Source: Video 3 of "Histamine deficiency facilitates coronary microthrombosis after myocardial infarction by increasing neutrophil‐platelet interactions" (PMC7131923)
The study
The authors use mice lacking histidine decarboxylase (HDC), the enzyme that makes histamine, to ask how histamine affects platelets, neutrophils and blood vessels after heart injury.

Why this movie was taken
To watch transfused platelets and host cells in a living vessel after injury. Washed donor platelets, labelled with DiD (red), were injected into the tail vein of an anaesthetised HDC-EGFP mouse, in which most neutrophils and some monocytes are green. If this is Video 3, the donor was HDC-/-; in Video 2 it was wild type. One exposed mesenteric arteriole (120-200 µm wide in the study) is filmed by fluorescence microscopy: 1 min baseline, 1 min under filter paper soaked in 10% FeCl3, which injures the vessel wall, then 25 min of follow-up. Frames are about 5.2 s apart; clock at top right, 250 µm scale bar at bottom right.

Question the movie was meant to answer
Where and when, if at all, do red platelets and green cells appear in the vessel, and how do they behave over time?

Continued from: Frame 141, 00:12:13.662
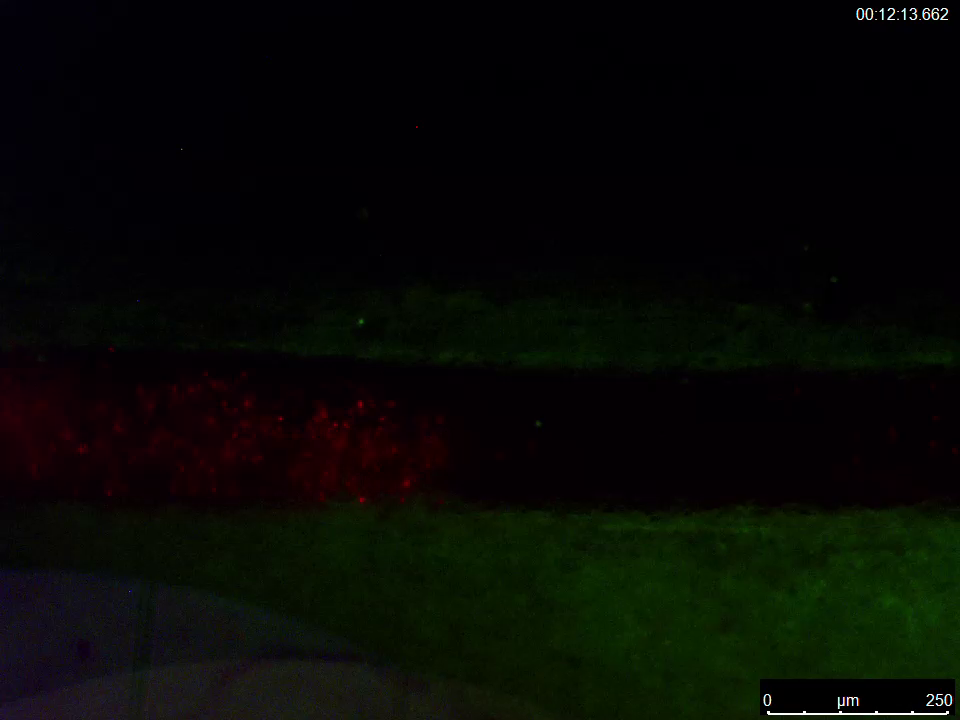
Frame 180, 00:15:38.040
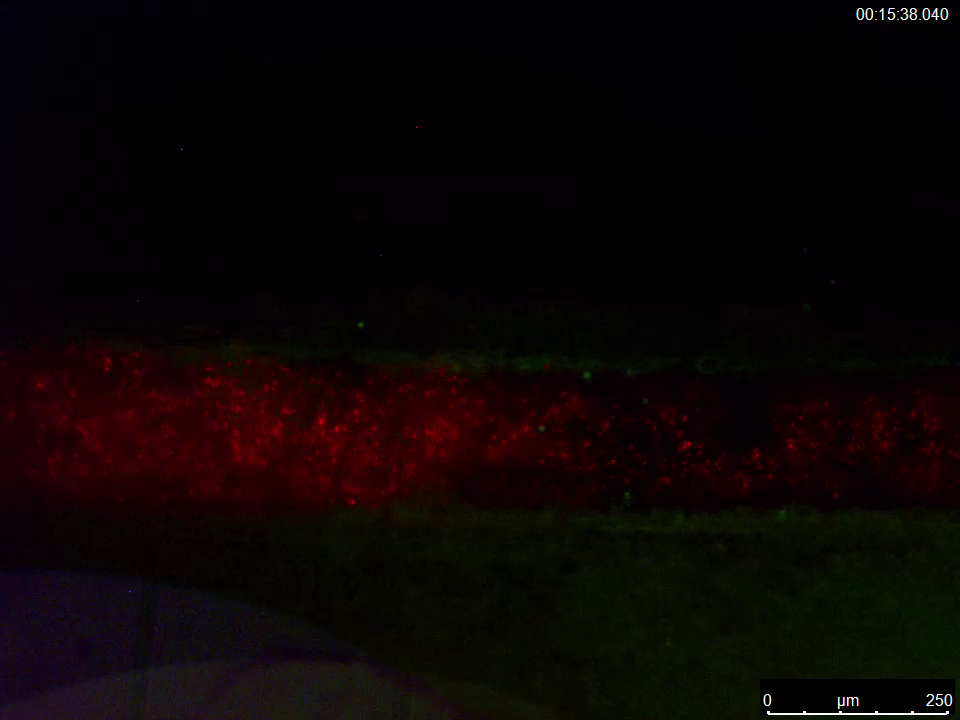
The injured arteriole rebuilds its platelet deposits within minutes of embolising, so the exposed wall is still adhesive. Scattered DiD-positive spots dot the cleared second and third sites by 12:45, thicken until about 13:58, then largely hold their pattern. They return as many small spots rather than one mass, which favours fresh capture over a returning embolus. The first site's deposit brightens and extends about 170 µm toward the second, although platelets already at its edge recoil about 20 µm the other way. The extension is therefore mostly new capture, even as platelets behind creep forward 25-50 µm. Tissue fluorescence dims meanwhile, so stronger illumination does not explain the gain. If the donor was HDC-/-, platelet-made histamine is not essential for this adhesion.

Elongated EGFP-positive cells, probably neutrophils, show for single frames along the margin opposite the fat-like cells at 12:19-12:24, so leukocytes are probably passing in moving blood. Others now stay: the stationary one persists, more hold near both margins from about 13:58, and by 15:38 a brighter one sits at the opposite margin. Some could lie outside the lumen.

A diffuse glow at the first deposit's advancing edge peaks around 13:21-13:58 and fades, possibly as blood was briefly displaced. No large embolus or clear change in vessel width is seen.

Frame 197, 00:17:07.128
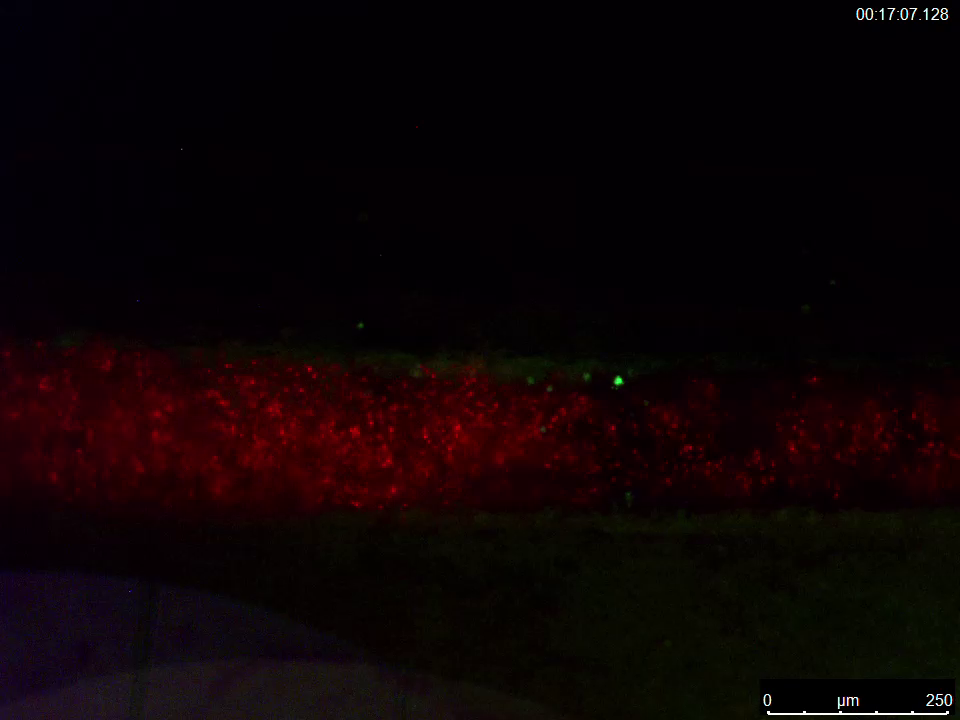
The injured arteriole is now recruiting EGFP-positive cells, probably neutrophils, at the margin opposite the fat-like cells. Between 15:59 and 16:04 a very bright one appears about 40 µm beyond the cell already there, then holds its place to 17:07. Such abrupt capture followed by arrest suggests arrival from blood, perhaps P-selectin tethering and then β2-integrin adhesion; its brightness could mean high HDC promoter activity, a small cluster or shallow position.

Two fainter cells appear nearby by 16:09 but keep moving toward the third site, one covering roughly 45 µm in a minute and drawing ahead of its partner. Their unequal speeds favour slow rolling or crawling over passive carriage on one sliding clot. The older stationary cell stays anchored.

Meanwhile the first site's dense DiD-positive region extends perhaps 50-70 µm toward the second. Part of this is movement: platelets along the deposit lurch forward together by about 10-15 µm between 15:48 and 16:09, with a brief margin glow that may reflect displaced blood, while the third-site deposits hold. Flow has probably strained the deposit's anchors without breaking them. No large embolus leaves, and the vessel does not clearly narrow.

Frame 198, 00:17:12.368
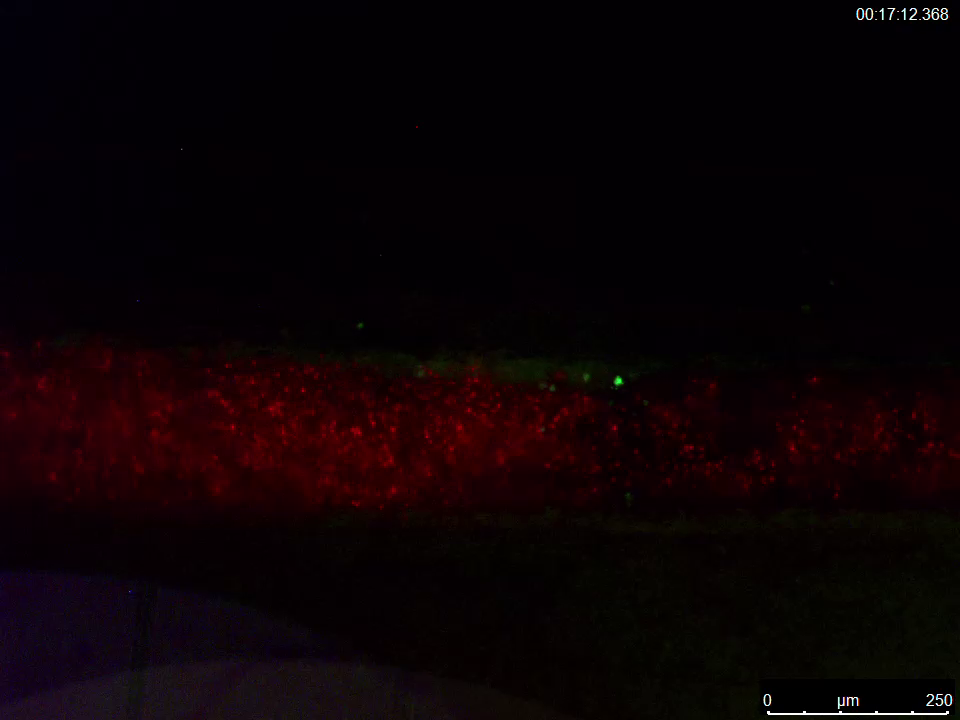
The injured arteriole keeps its platelets anchored while one EGFP-positive cell, probably a neutrophil, makes a quick step along the margin opposite the fat-like cells. The trailing member of the moving pair advances roughly 15-20 µm toward the third site in 5 s, while its partner shifts only about 5 µm, so the gap between them roughly halves. If this is the same cell, over 3 µm/s is too fast for typical neutrophil crawling and far too slow for free arteriolar flow. Jerky rolling, with P-selectin-PSGL-1 bonds breaking and re-forming, fits best, which weakens the crawling option I left open earlier. A cell on a small loosened clump could also move this way.

The very bright cell and the older stationary one beside it do not move, so firm arrest and slow movement coexist within tens of micrometres. DiD-positive platelets keep their pattern; their slight dimming accompanies a loss of tissue fluorescence, so it does not indicate shedding.

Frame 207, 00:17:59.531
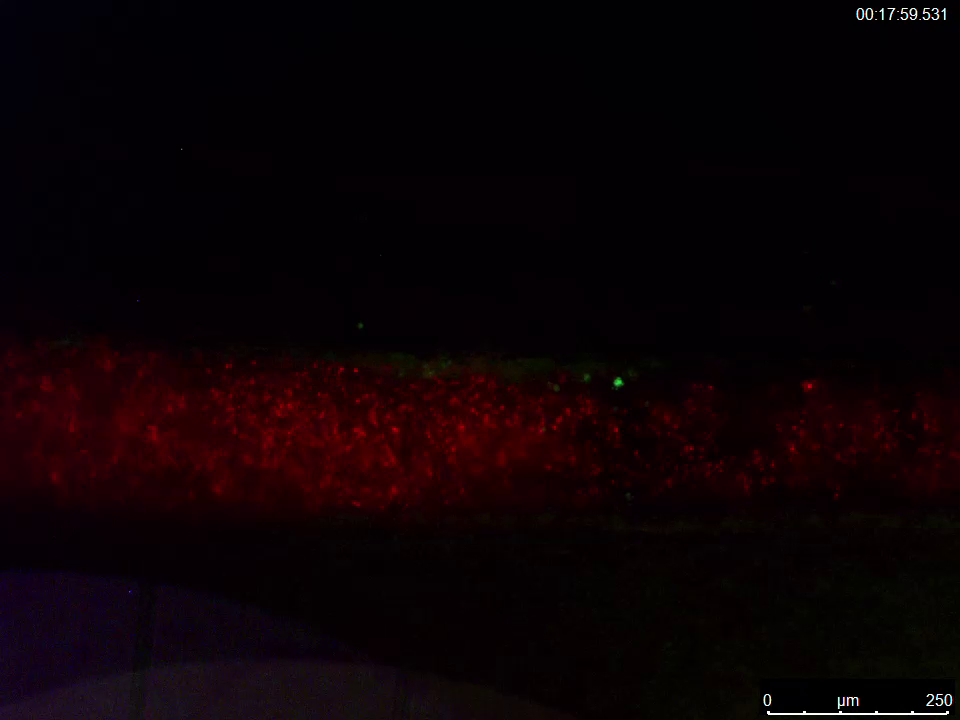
The injured arteriole is holding its platelet deposits nearly steady, with attachment and loss probably close to balance, while one small aggregate grows. At the third site's margin opposite the fat-like cells, a faint DiD-positive spot becomes about twice as bright over 35-40 s and stays in place, although tissue fluorescence dims. Its neighbours do not brighten with it, so local capture of more platelets, perhaps through ADP and αIIbβ3, fits better than a focus change. Elsewhere the deposits keep their broad pattern; much of the first-site mass and its extension creep forward roughly 5-15 µm, farthest on this same side, and no embolus leaves.

The moving EGFP-positive pair has almost stopped: the leader gains only about 5 µm in 47 s, and its fainter partner, still visible about 10-15 µm behind it at 17:54, is lost in the dimming by 17:59. Slow rolling giving way to β2-integrin arrest is plausible, though a settling clump would look similar. The 17:12 jump was therefore not sustained rolling. The very bright cell and its older neighbour stay anchored, and no new EGFP-positive arrival is clear.

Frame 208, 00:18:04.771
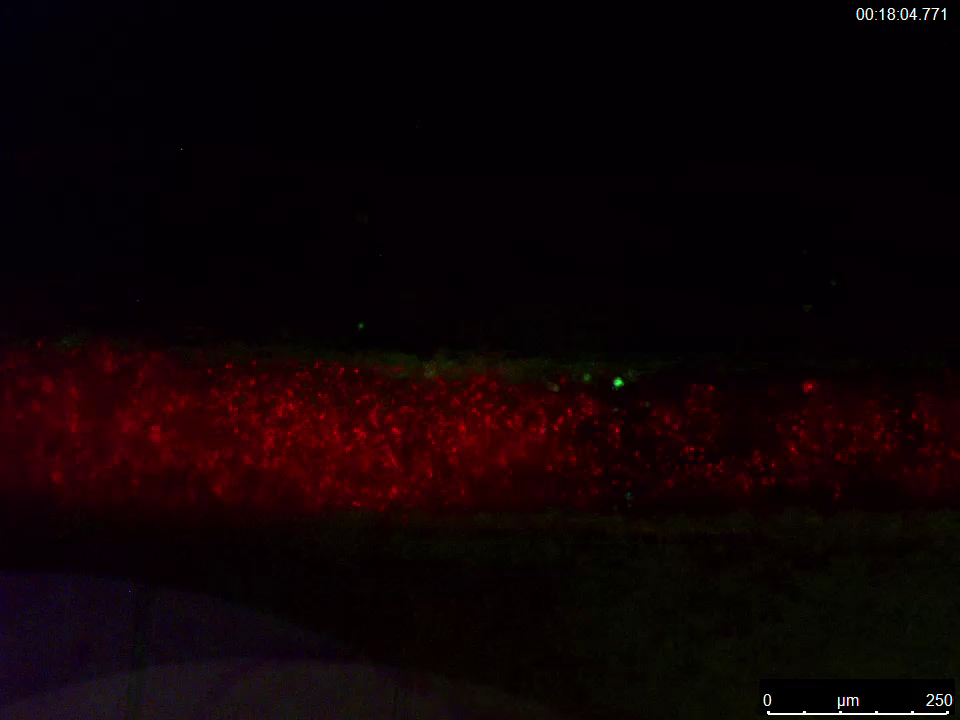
The injured arteriole shows no clear change in adhesion over these 5 s: its platelet deposits and arrested leukocytes stay in place. The DiD-positive pattern at the first site and in the stretch toward the second looks slightly brighter, but tissue fluorescence outside the vessel rises with it and the individual patches keep their positions, so this does not show new platelet capture. The compact aggregate at the third site's margin opposite the fat-like cells also persists, which supports stable attachment, probably through αIIbβ3-linked platelets, although it does not visibly grow further.

The very bright EGFP-positive cell, its older neighbour and the faint leader of the former moving pair do not measurably advance. For the leader, this extends the near-stop seen by 17:59 and fits firm arrest, probably on β2 integrins, although a pause between slow steps is still possible over so short an interval. No embolus leaves, and the vessel keeps its width.

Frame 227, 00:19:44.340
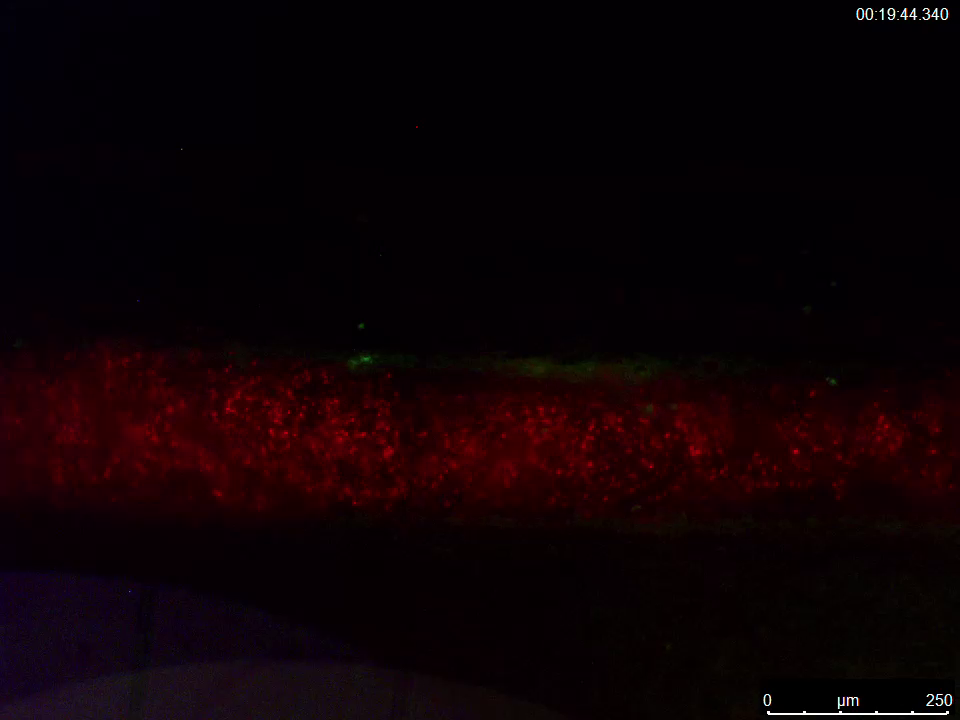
The injured arteriole is remodelling its platelet deposits again: the dense DiD-positive mass that began at the first site now reaches through the second. Its front moves roughly 100-150 µm toward the third site in a burst from 19:12 to 19:34, then rests, while a thinner gap opens behind it and the margin glow shifts the same way. The slide is uneven: trackable platelets on the side away from the fat-like cells move 40-100 µm, those near the other margin only 10-20 µm. A loosened mass shearing over a part that stays anchored explains this better than capture alone, although new platelets may also attach. It resembles the slide before the 12:13 embolus, but no comparable abrupt clearance has occurred.

The very bright EGFP-positive cell slips about 25-30 µm downstream by 18:15-18:20 and is lost by 18:26, and its older neighbour leaves its place too, so these arrests were less durable than I suggested. About five EGFP-positive cells, probably neutrophils, cluster nearby from 18:26, some perhaps the same ones. Part of the cluster advances about 50 µm between 19:02 and 19:18, as the platelets move, and is gone at 19:23, carried off or buried. Others hold behind the mass from 19:18 and near the third site from 19:34.

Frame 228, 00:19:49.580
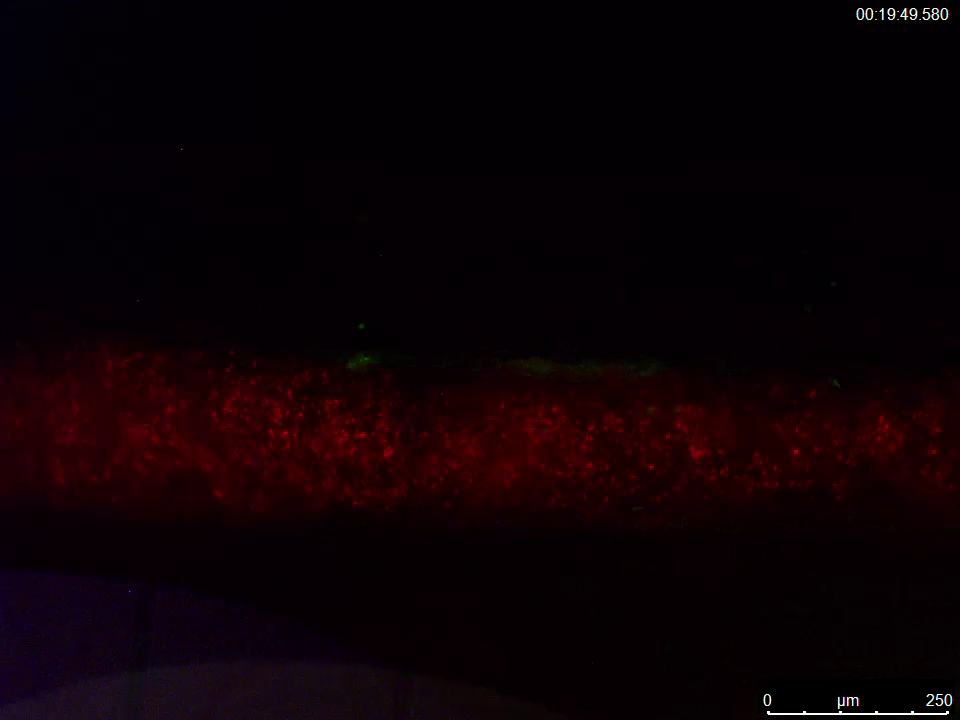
The injured arteriole's platelet mass is at rest, at least briefly, after its slide toward the third site ended about 15 s ago. Recognisable DiD-positive aggregates on both sides of the thin gap mostly keep their places to within about 2 µm over this interval, and the gap does not widen. The mass has probably caught on the wall or on deposits ahead of it, with αIIbβ3-fibrinogen links holding against flow. Reduced flow would also let it rest, and five seconds cannot tell a stable hold from a pause before embolisation.

The EGFP-positive cells at the margin behind the mass shift no more than about 5 µm, consistent with continued arrest or with carriage on settling platelets. The one near the third site moves only about 3 µm and looks more elongated, possibly from slow rolling or stretching under shear, though it is faint. EGFP and the margin glow weaken together with tissue fluorescence, so this does not show leukocyte loss.

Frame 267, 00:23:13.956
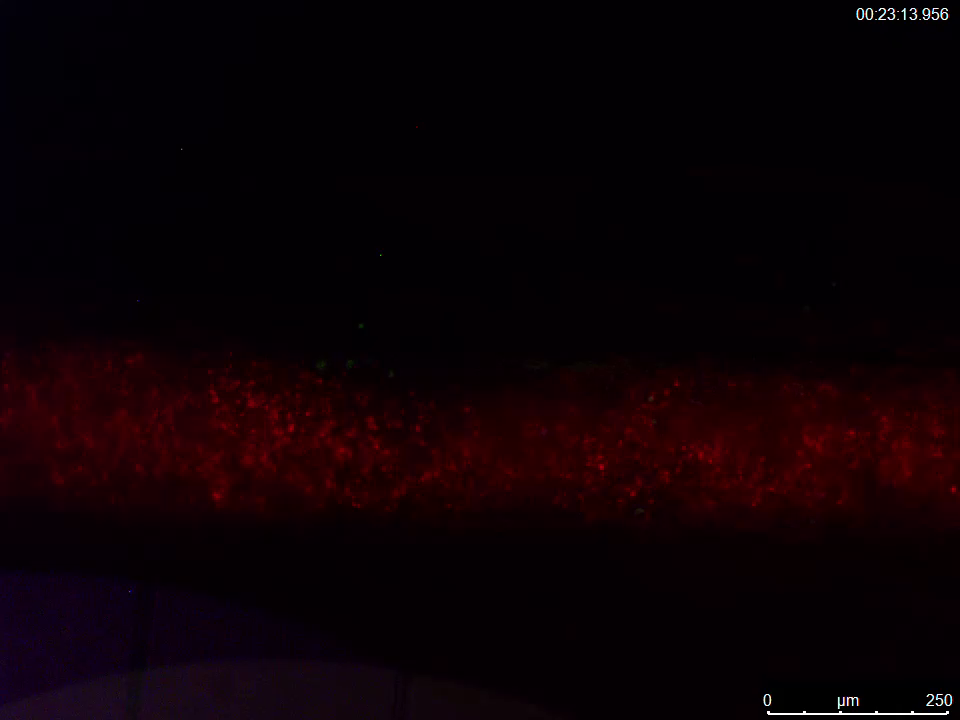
The injured arteriole's pause did not last: the gap widens as platelets on its two sides move apart. Ahead of it, the leading mass creeps 20-60 µm toward the third site, mostly between 20:57 and 22:42, and merges with the deposits there without breaking away. Behind it, the first-site platelets pull back the other way, up to roughly 75 µm on the side away from the fat-like cells and only a few micrometres near the other margin, most of it by 21:45. A bright tissue cell outside stays fixed, so this is not drift. Retraction against the embolus's direction suggests contraction toward an anchored region, since platelet actomyosin contracts clots in other work (PMC10877441), or elastic recoil after the earlier slide. Ahead of the gap, shear probably pulls the mass as αIIbβ3-fibrinogen links break and re-form.

EGFP-positive cells, probably neutrophils, gather on the leading mass near the margin opposite the fat-like cells. Several advance about 55-90 µm between 21:35 and 22:42, near 1 µm/s, then slip back slightly; they are probably carried by the deforming clot. Most are gone by 23:13. Behind the gap, one cell retreats about 40 µm with the retracting platelets, while two others hold from about 21:00, suggesting firm arrest.

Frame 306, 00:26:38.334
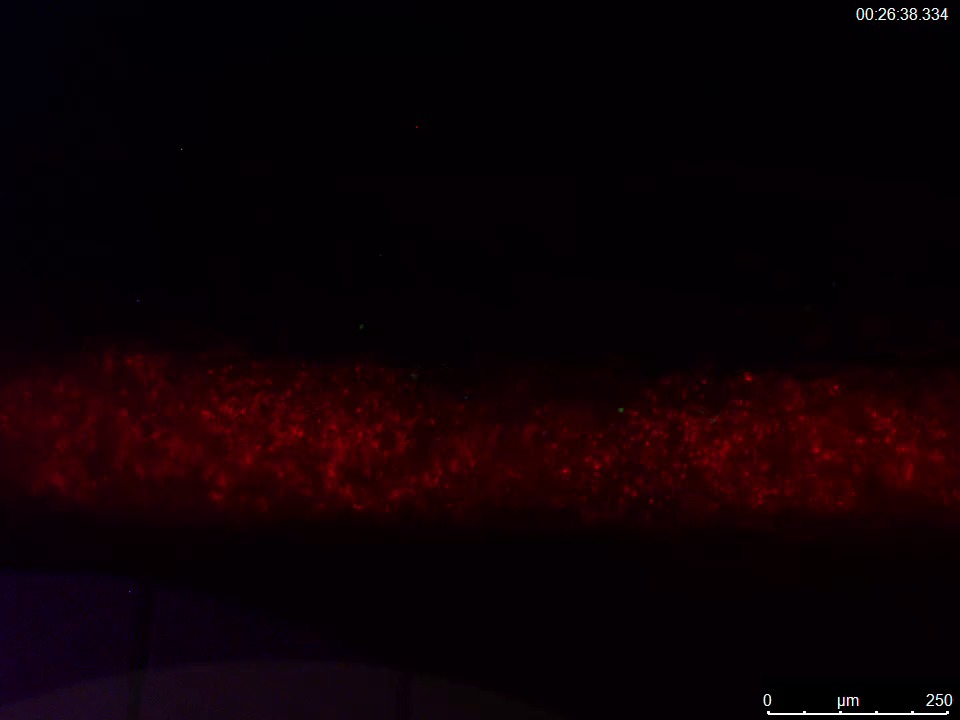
The injured arteriole's first-site platelet mass lurches forward again, about 24 minutes into the recording. Between about 24:12 and 25:10 its DiD-positive aggregates move roughly 25-55 µm into the gap, least near the margin by the fat-like cells, reversing much of the earlier retraction. Flow has probably overcome the tension or anchoring that held it. The mass also brightens and the gap narrows; continued capture may add to this, but tissue fluorescence has faded out, so brightness alone cannot separate growth from an imaging change. The leading mass shifts only a few micrometres, and no large embolus leaves.

EGFP-positive cells, probably neutrophils, move with this disturbance. From 24:22 those behind the gap let go in turn and run together, one signal covering about 160 µm in 26 s at roughly 6 µm/s, then pause as a bright cluster from 24:48. This fits release and rolling, or carriage on a small clump, followed by re-arrest. The cluster moves on after 25:04 and is gone by 26:01. Another bright cell crosses the gap at 3-4 µm/s from 26:07 and lodges at the leading mass's near edge at 26:33. Deeper in that mass, one or two fainter cells hold from about 24:22, so durable and brief contacts coexist.

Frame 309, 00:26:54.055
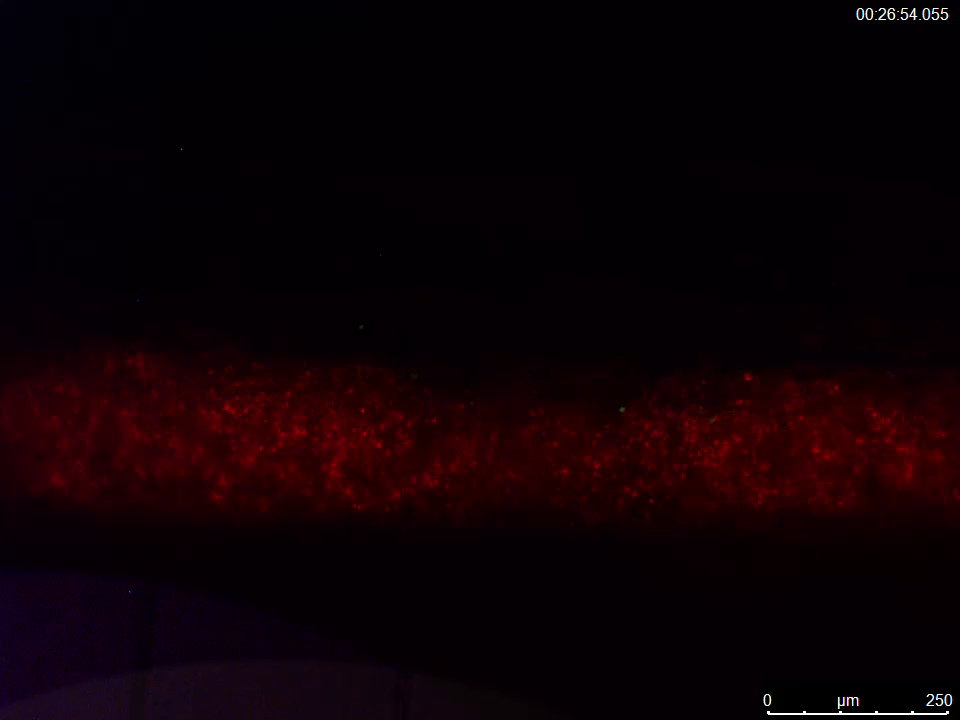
The injured arteriole holds its platelets essentially steady over these 16 s while leukocyte contacts remain brief. DiD-positive aggregates keep their pattern, the leading mass does not move, the first-site deposit creeps forward no more than about 5 µm, and no embolus leaves. They are therefore still anchored, probably through αIIbβ3-linked contacts, and any growth is too slow to register here; their slight dimming does not establish shedding.

At 26:43 an EGFP-positive cell or small cluster, probably neutrophils, appears in the gap near the margin opposite the fat-like cells. By 26:48 it has left that spot, and a fainter spot lies about 65 µm farther toward the third site. If this is the same cell, its roughly 12 µm/s fits rolling on transient tethers, perhaps P-selectin-PSGL-1, that did not become firm arrest. The bright EGFP-positive cell at the leading mass's near edge shifts no more than about 3 µm, consistent with arrest on the wall or platelets. Fleeting and more durable leukocyte contacts thus still coexist late in the response.

